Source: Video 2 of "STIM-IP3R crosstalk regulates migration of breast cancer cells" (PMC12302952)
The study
The authors delete the endoplasmic reticulum calcium sensors STIM1, STIM2 or both in human breast cancer cells, and study cell migration and calcium release through IP3 receptors, the channels that let calcium out of the endoplasmic reticulum.

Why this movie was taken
It is one of a set comparing genotypes; this one shows MDA-MB-231 cells lacking STIM1 (CRISPR knockout, STIM2 still present). Cells carry Cal-520, a calcium dye that brightens when calcium rises, EGTA to buffer calcium and limit its spread, and caged IP3. A 1 s pulse of 405 nm light at 10 s (frame 500) releases the IP3. External calcium is kept low (70 µM) to avoid store-operated entry. Single greyscale panel, total internal reflection fluorescence, which images a thin layer next to the coverslip. Acquired at 50 frames per second, 10 s before and 60 s after uncaging; field about 53 by 44 µm (0.22 µm per pixel). The grey bar (100 to 400) appears to be an intensity scale; no units are given. Many frames in the file are repeats.

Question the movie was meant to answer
Does calcium change in a cell without STIM1 after IP3 is released, and if so when, where and in what spatial pattern?

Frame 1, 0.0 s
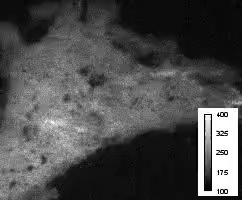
Calcium in this MDA-MB-231 cell is probably at rest, because the caged IP3 inside it cannot yet act, though a single frame cannot rule out slow drift or sporadic release. SERCA pumps normally load the endoplasmic reticulum with calcium, and IP3 receptors let it out when they bind both IP3 and calcium. In other cells, receptors clustered near the plasma membrane open together as brief local puffs, and calcium spreading between clusters can recruit them into a cell-wide wave. EGTA should intercept much of that spread and keep clusters apart.

STIM1 senses falling store calcium and opens Orai entry channels. Here it is missing and STIM2 remains, while low external calcium limits entry, so the flash at 10 s tests mainly how the stores release calcium.

Cal-520 fills the broad, spread cell body and its tapering extension with moderate, grainy fluorescence. The few brighter streaks near the lower body and along the extension could be thicker or more closely attached cytoplasm, trapped dye or locally higher calcium; only change over time will tell. The small dark spots are probably vesicles or other organelles that exclude dye, or places where the membrane lifts off the glass.

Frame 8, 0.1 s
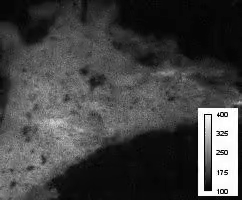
The cell shows no calcium release over this tenth of a second, as expected with its IP3 still caged. Cal-520 shows no new bright focus in the cell body or the extension. The interval is too short to tell how often the receptors might open spontaneously, because puffs in human embryonic kidney cells last only about 25 to 30 ms at half height (PMC9996433) and recur irregularly.

The whole cell dims by about 12%, more than its usual fluctuation. The drop hits body, extension and cell-free background together, so it probably reflects the start of illumination or of the video rather than pumps clearing calcium, and the first frame is a poor measure of rest.

The brighter streaks remain in the same places, and the dark spots also stay put, which fits organelles or gaps in adhesion, neither of which would be expected to move noticeably in so short a time.

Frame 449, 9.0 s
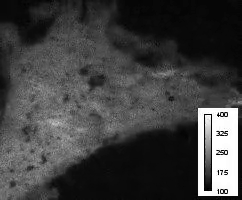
The cell remains at rest until just before uncaging, with no sign that its IP3 receptors are opening in bursts. Followed about every 0.12 s, Cal-520 shows no focus that rises clearly above the grain and no spreading front anywhere in the cell. This rules out a sustained rise, a slow wave or frequent bright puffs; weak or very short openings could still fall between samples.

Cal-520 dims slightly and gradually, by about 4% from 1 to 9 s, across the cell body and extension together. Photobleaching under continuous illumination is the likeliest cause; a small fall in resting calcium or a slight focus drift could look similar. After the flash, calcium signals will have to be judged against this sinking baseline.

The streaks persist in place for nine seconds, far longer than a puff, so they are more likely thicker or closely attached cytoplasm, or trapped dye, than calcium release. The larger dark spots also stay put, while the cell's outline barely changes, so migration contributes little on this timescale.

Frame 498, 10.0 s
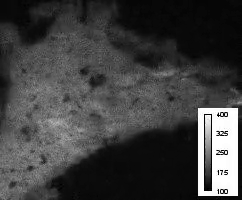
The cell reaches the moment of uncaging still at rest, with no detectable calcium release in its last second of baseline. Cal-520 shows no new focus that rises above the grain and fades, so bright, long-lasting spontaneous release was absent here. Puffs in human embryonic kidney cells last only some 25 to 30 ms at half height (PMC9996433), so an isolated brief or weak opening could still have passed between samples or been lost in the noise.

The lower-body streak looks a little more diffuse, but it varies as much between neighbouring moments, so this is not evidence of local calcium falling.

The absence of a response at 10.0 s says nothing yet about the missing STIM1. The light pulse is only just starting, and IP3 must be freed, bind its receptors and open them before calcium can reach the dye. Changes from here on can be compared with this quiet baseline.

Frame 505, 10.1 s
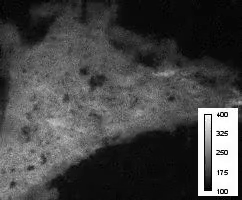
The cell is now under the uncaging light, so IP3 should be appearing throughout the illuminated cytoplasm, but a calcium response is not yet certain. Cal-520 fluorescence steps up by about 13 to 14% in the cell body, extension and thin margins within 0.1 s, with no moving front.

This step is weak evidence for calcium. It is nearly proportional to brightness everywhere, and smaller steps occur at the same moment in the companion wild-type, STIM2-deficient and double-deficient cells. The flash probably changes the light coming from the dye, although IP3 receptors opening across the cell could add to it.

A better candidate for release is a compact patch, about 2 µm wide, near the base of the extension. It stands out more than any local fluctuation during the quiet baseline, so it may be the first puff from an IP3 receptor cluster, but a single moment cannot prove it. The lower-body streak also looks brighter, in line with the rest of the cell.

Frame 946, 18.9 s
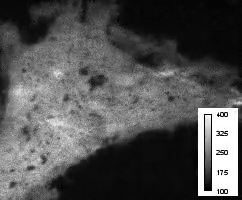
The STIM1-deficient cell now releases calcium in many brief local bursts, most likely puffs from IP3 receptor clusters. They begin while the light is still on: at 10.4 s the base of the extension flashes to about 2.5 times its resting brightness and a smaller focus appears in the upper body. The extension base fires again and again, at 10.6, 12.2, 12.6, 14.3, 16.1 and 17.5 s, from two neighbouring spots about 4 µm apart. Weaker bursts scatter through the body, toward the lower margin and at the neck of an upper projection, giving at least 70 by 18.9 s.

Most bursts fill a single sample about 0.1 s apart from the next. The largest are 5 to 6 µm wide, broad for one cluster, so adjacent clusters probably fire together there; none launches a wave through the cell, as expected if EGTA limits spread.

The initial step persists after the pulse, but similar steps persist in companion cells, so it need not be calcium. From about 12 s, however, fluorescence climbs steadily everywhere, to about 1.5 times rest, showing that calcium also builds up globally. STIM1 is therefore not essential for IP3-evoked release here.

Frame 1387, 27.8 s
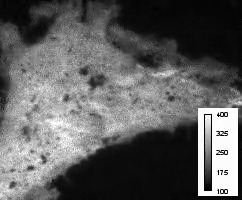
Calcium release is at its busiest: the STIM1-deficient cell fires at least 85 local bursts in nine seconds while calcium builds up throughout. The base of the extension remains the strongest site, with large flashes at 19.3, 22.3, 23.4 and 24.4 s, but these become weaker against the rising background. Smaller foci recur in the upper body, mid-body, lower margin and lower-body streak.

The streak brightens at 22.9 to 23.3 s and again from 24.7 s, falling back between, so these are separate bursts rather than one prolonged release. Repeated activity at the same places points to IP3 receptor clusters that stay put, as in human embryonic kidney cells (PMC5702060), and shows that the streak is not purely structural.

No front leaves any site. Relative to rest, the body, extension, thin margins and projections rise together, to about 1.8 to 1.9 times by 27.8 s. Bleaching would dim them, so release exceeds removal by SERCA and plasma membrane pumps. In other cells, IP3 also drives a diffuse release distinct from puffs (PMC7253181); that, with EGTA nearing saturation, could explain the even climb.

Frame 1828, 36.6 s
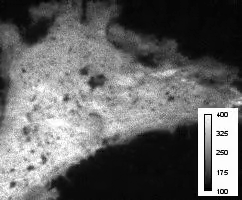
The STIM1-deficient cell's local bursts become scarcer, while its cell-wide calcium rise slows toward a plateau. Bursts fall to about 32 in this interval, roughly a third of the preceding rate. The extension base still produces the largest, at 29.4, 30.1 and 32.3 s, and a few small foci appear in the body. The lower-body streak now holds steady, so its brightness is no longer evidence of separate release.

Relative to rest, all parts of the cell stand at about twofold by 36.6 s, thin margins included; the larger absolute gain in the lower body reflects its greater starting brightness rather than more calcium. Release therefore seems nearly balanced by removal across the cell.

Most of the cell remains below the display maximum, so the drop in bursts is probably real. In human embryonic kidney cells, puffs end before the global peak because stores are partly depleted, and they do so even when EGTA blunts the cytosolic rise (PMC7253181). Store depletion is thus a better guess here than calcium inhibition of the receptors, though falling IP3 could contribute. No travelling front appears.

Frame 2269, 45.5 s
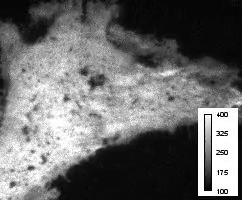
The STIM1-deficient cell, after a pause in its calcium rise until about 39 s, begins to gain again. Cal-520 climbs in the body, extension, thin margins and projections together, reaching about 2.2 to 2.4 times rest by 45.5 s where the display can still show it. The lower body looks most dramatic because it started brightest and is approaching the display maximum, which flattens its measured gain.

Local bursts continue, though fewer and weaker. The base of the extension flashes at 39.8 s, with further activity at 40.1 and 42.8 s, and small foci appear in the upper and mid-body, some beside the streak near 41 s. Each fades by the next sample or two, and no front leaves them, so these fixed clusters still open without triggering a wave.

The renewed rise comes as bursts dwindle, so puffs alone are an unlikely driver. It implies that IP3 is still active and stores are not exhausted, probably with many scattered receptors releasing diffusely while SERCA and membrane pumps fall behind, or with EGTA losing spare capacity. STIM2-driven entry is limited by low external calcium but not excluded.

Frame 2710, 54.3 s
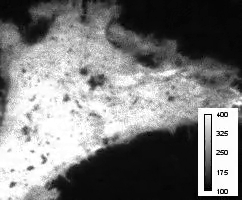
The STIM1-deficient cell accumulates calcium faster now, 44 s after uncaging, with no sign of recovery. Cal-520 gains about a fifth in the upper body, extension, thin margins and projections alike, reaching about 2.7 to 2.9 times rest. The lower body seems to rise less only because much of it has reached the display maximum.

This acceleration comes as local bursts almost vanish. At least eight are still visible, mostly weak flashes from the same extension-base sites, at 45.6, 48.0, 49.4 and 53.8 s. Parts of the lower body are too bright to show puffs, but the extension and upper body are not, so the scarcity there is probably real. Diffuse release that does not depend on puffs, as described in human embryonic kidney cells (PMC7253181), fits best; progressive EGTA saturation could amplify it, and slow STIM2-driven entry remains possible. This movie cannot separate entry from store release.

The brightest zone widens toward the upper body, but regions beyond it brighten at the same time. A uniform rise is pushing more of an unevenly bright cell past the display maximum, rather than a wave crossing it. The dye-excluding spots stay sharp and in place, making a focus shift a less likely cause.

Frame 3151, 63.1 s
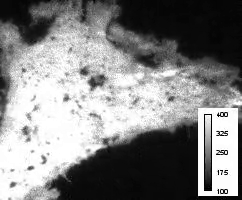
The STIM1-deficient cell reaches its calcium peak in this interval, about 50 s after uncaging, and has stopped gaining by 63.1 s. Cal-520 climbs until about 60 s, then levels off and dips slightly in the regions that can still be read. Release and clearance are therefore roughly in balance, with no sudden collapse and no front.

The upper body, extension, thin margins and outermost projections all peak at about 2.9 to 3.2 times rest. The margins look as though they change little only because their thin cytoplasm holds less dye; they give no evidence of a calcium gradient or of fewer IP3 receptors. Most of the lower body sits at the display maximum, so its true peak and any puffs there are hidden.

No burst is detected in this interval, even at the extension base, which fired repeatedly before and where a moderate flash could still have shown. Calcium thus stays highest with puffs apparently silent, supporting diffuse release over puffs or a regenerative wave as what sustains it. Partly emptied stores could explain the silence, since puffs in human embryonic kidney cells depend on store content (PMC7253181).

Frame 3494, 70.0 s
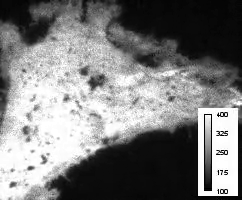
The STIM1-deficient cell is coming down from its calcium peak, slowly at first and faster over the last four seconds. Cal-520 dims together through the upper body, extension, thin margins and projections, with no sweeping front, and the area at the display maximum shrinks. The late fall, about 1.5% per second in the upper body, is roughly three times the dimming seen at rest, so bleaching alone is unlikely to explain it. SERCA and membrane pumps probably now outpace release as IP3 is lost, stores run down or receptors inactivate. The sharp, stationary dark spots argue against lost focus.

The signal still stands at about 2.7 to 2.9 times rest in readable regions, so recovery is only beginning.

A bright patch near the lower margin, at the base of the extension, stands out at 70.0 s, but it has been there throughout the interval and dims along with its surroundings. It is a brighter part of the cell rather than a new puff. No local burst is detected as calcium falls, although small ones, or any in the saturated lower body, would be missed.

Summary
IP3 receptors release calcium from the endoplasmic reticulum, and SERCA and plasma membrane pumps remove it. This STIM1-deficient cell stayed at rest until 10 s, dimming slightly, probably from bleaching. At the flash, Cal-520 stepped up everywhere by about 13 to 14%; companion genotypes show smaller steps, so this is probably at least partly a light effect. A possible puff at 10.1 s and clear ones from 10.4 s followed. Bursts arose at scattered sites, but by far the largest came repeatedly from two neighbouring spots at the base of the extension. At least 70 were seen by 18.9 s and 85 more by 27.8 s, after which they dwindled; the last was seen at 53.8 s.

Meanwhile calcium climbed throughout the cell from about 12 s, paused near twofold at 36 to 39 s, then rose faster to about threefold near 60 s. Thin margins rose in proportion to the body, and the lower body exceeded the display range. Scattered receptors releasing diffusely probably outpaced clearance as EGTA became loaded. A gradual fall followed, but calcium was still far above rest at 70.0 s.

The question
Yes, calcium rises after IP3 release in this cell without STIM1. Local bursts begin within half a second of the flash and are most frequent from 12 to 28 s. They recur at fixed sites, strongest at the extension base, and launch no travelling wave. A broad rise develops nearly in step across the cell, peaks about 50 s after the flash, and has only begun to reverse by the end.

The companion wild-type and double-deficient cells show fewer bursts and little cell-wide build-up, but single cells cannot show what STIM1 loss changes. Samples about 0.12 s apart make burst counts minimums, saturation hides late lower-body detail, and STIM2-driven entry is not excluded.

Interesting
1. The base of the extension flashes some thirty times, up to about 3.5 times rest and 5 to 6 µm wide, and stays active longest. Several receptor clusters may sit close together there and fire jointly. I am confident of the repeated site, less of the reason; tagged IP3 receptors imaged in the same cell, with puffs mapped at full frame rate, would test it.

2. The fastest late rise, from about 43 to 58 s, comes as bursts disappear, even where a moderate burst could still show. The cell may shift from puffs to diffuse release as stores partly empty, as in human embryonic kidney cells (PMC7253181). Confidence is moderate; an endoplasmic reticulum calcium sensor, and Orai block or removal of external calcium, would separate release from entry.

3. The rise has two phases with a pause between. EGTA running out of capacity, renewed release or late STIM2-driven entry could each cause the second. The pause is clear but its cause is not; repeating it with different EGTA loads and in cells lacking both STIMs would help.

